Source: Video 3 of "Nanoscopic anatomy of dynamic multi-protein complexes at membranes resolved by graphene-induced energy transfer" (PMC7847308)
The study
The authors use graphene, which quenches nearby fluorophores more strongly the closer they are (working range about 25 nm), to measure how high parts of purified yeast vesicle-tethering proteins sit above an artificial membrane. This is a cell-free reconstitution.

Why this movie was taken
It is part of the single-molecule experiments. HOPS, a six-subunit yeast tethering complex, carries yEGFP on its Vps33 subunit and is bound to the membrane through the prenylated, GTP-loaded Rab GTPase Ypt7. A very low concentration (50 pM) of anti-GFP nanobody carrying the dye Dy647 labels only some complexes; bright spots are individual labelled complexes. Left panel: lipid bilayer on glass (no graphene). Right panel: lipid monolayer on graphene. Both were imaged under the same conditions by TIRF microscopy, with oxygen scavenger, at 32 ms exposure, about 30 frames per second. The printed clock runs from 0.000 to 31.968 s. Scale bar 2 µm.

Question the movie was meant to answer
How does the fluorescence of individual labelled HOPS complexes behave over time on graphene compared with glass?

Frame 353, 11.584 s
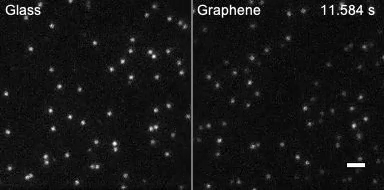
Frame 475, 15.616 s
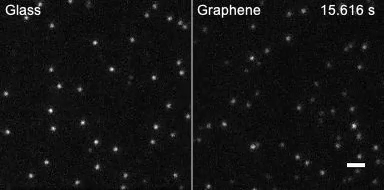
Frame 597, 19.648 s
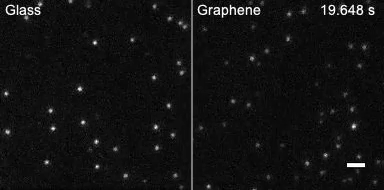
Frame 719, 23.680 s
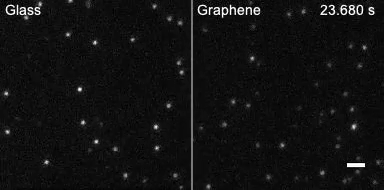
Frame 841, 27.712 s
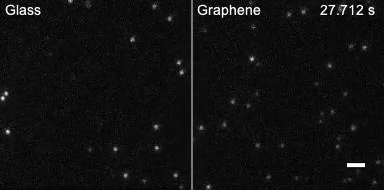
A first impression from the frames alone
One fixed complex on glass steps through several brightness levels, becomes the brightest spot on glass, then vanishes. Seen: this complex is dim near 10.9-12.8 s, bright at 13.6 s, dim again by 14.6 s, brighter from about 18.2 s, and still brighter at 24.6-26.5 s. It is then the strongest spot on glass, and it is gone at 27.3 s. The notes mention the early two-level switching and some brightening in place, but not this late climb. Graphene cannot cause it. Inference: a dye that reorients or switches between environments, for example by sticking to the protein or lipid, or a second labelled nanobody or complex arriving. A second dye should normally leave two downward steps, whereas the sheets show only presence and then absence. If one dye can change this much without a quencher, graded rises on graphene are weaker evidence that Vps33 changes height.

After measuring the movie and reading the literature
One unquenched complex on glass switches brightness repeatedly
On plain glass, where nothing should dim the dye, one labelled protein complex switched between about three brightness levels, ended at its brightest and vanished in one step, while 78 of 80 well-separated spots there showed no clear upward step.

The cause of this event cannot be tested on this file: there is no polarisation, lifetime or spectrum, and only every second frame. What follows is one complex plus a count.

The authors read brightness changes of single HOPS complexes on graphene as changes in height. Glass is the control, where the dye should stay constant until it bleaches. One complex on glass did not.

It is real. It holds a mid-high level until 10.7 s, drops by about 40%, returns at 12.9-13.8 s, drops again, flickers from 16 to 20.5 s, holds the mid-high level to 24.6 s, takes one further step of about 20% and disappears between 27.28 and 27.34 s. The display clips its bright phases, but the unclipped edge gives the same steps, 1 : 1.55 : 1.95. Steady spots do not change with it. The "late climb" is therefore mostly a return to the starting level.

The first reader's two refuting tests came out against two separate complexes: no centre shift above 0.1 pixel at the rises and no second downward step. The spot did shift 27-42 nm twice between 17 and 20.5 s, but this did not follow brightness, and 4 of 36 glass spots show shifts above 0.25 pixel, so I draw nothing from it.

I favour one dye changing orientation or surroundings (60%). Against this, the lowest level is already a normal single dye, the highest is nearly double it, and this is the brightest of 96 traces. Two close dyes leaving together stay possible (28%).

It is rare. Upward steps above 20% occur in 2 of 80 isolated glass traces and 27 of 55 on graphene; with graphene-like noise added to the glass traces, 1 of 80. In total there are 4 upward steps in 1055 s on glass, three from this spot, against 43 in 893 s on graphene. This supports the authors' contrast.

Their text says pronounced fluctuations were not observed on glass, and Figure 5 plots flat glass traces; Figure 5 supplements 1-3 show no switching trace. Taken literally, Video 3 holds an exception. The nearest paper I opened already reports a small fraction of fluctuating control molecules, and DY647 brightness is known to depend on its surroundings. Related work separates height from photophysics by lifetime. The other movies are ensemble bleaching.

This is an uncommon but ordinary single-molecule exception, and only a mild caution about reading individual graphene traces.

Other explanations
1) Two dyes within about 20 nm, lost together by detachment or coupled quenching. For: 1.95 ratio; unusually bright; a few percent of glass traces in the paper bleach in two steps. Against: 1.55 intermediate level, repeated reversals, no second step; independent bleaching within 66 ms about 0.5%, which does not apply to joint detachment. About 28%.
2) A second, laterally separate complex arriving. For: late rise. Against: no shift or broadening at the rise, no two-step loss. About 3%.
3) Lateral hop between sites as sole cause. For: 27-42 nm excursions. Against: the largest brightness changes occur without movement; r about 0.07. About 4%.
4) Artefact (clipping, codec, focus, neighbour bleed). Against: unclipped wings give the same steps, steady spots exclude focus and laser, neighbours gone by about 11 s. For: an 8-sample periodicity in background change and similar excursions in other spots mean the codec could contribute to the position shifts. About 5% for the brightness levels.

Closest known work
Nearest: PMC5056435 (opened): surface-induced attenuation on graphene oxide; its control labelled at the other terminus has >94% flat traces and "a very small fraction of the traces exhibit fluctuations". Same: rare fluctuating control molecules in an intensity-to-height method. Differs: rhodamine on a peptide, control still has a quencher. Left as new: only that 1-2 of 80 Dy647-nanobody/HOPS spots do so on bare glass.
PMC3893224 (opened): DY647 brightness varies about 40% with DNA sequence. Differs: ensemble, no switching in time.
PMC9916991 (opened): Cy5 has an emissive photo-isomer; isomerisation depends on environment and protein binding. Differs: microsecond kinetics.
PMC3913624 (opened): dyes stick to bilayers and mislead; Dy647 not seen in the passages read.
PMC11468539 (opened): graphene transfer with lifetime correlated to intensity, the control missing here.
PMC9592082 (opened): cryo-EM HOPS has a stiff core and flexible ends; concerns HOPS motion, not dye behaviour.

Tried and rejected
Clipped aperture brightness, replaced by masked fits and wing flux. My first statement that no other spot moved like the target was wrong: it used y only; with x and y, 4 of 36 exceed 0.25 px (the largest, (155,126), also had a partner nearby earlier). Noise as the reason for the glass/graphene difference: rejected by adding noise. Most other stepped glass traces are downward only (21 down, 4 up), as expected when unresolved neighbours bleach. (134,100) dims only because its fixed-centre fit missed movement, (96,141) drifts only 10-20% plus blinks. (154,76), not isolated, also has an upward step and was not counted. Searches for collective switching of two Cy5 dyes and dye reorientation found nothing closer.

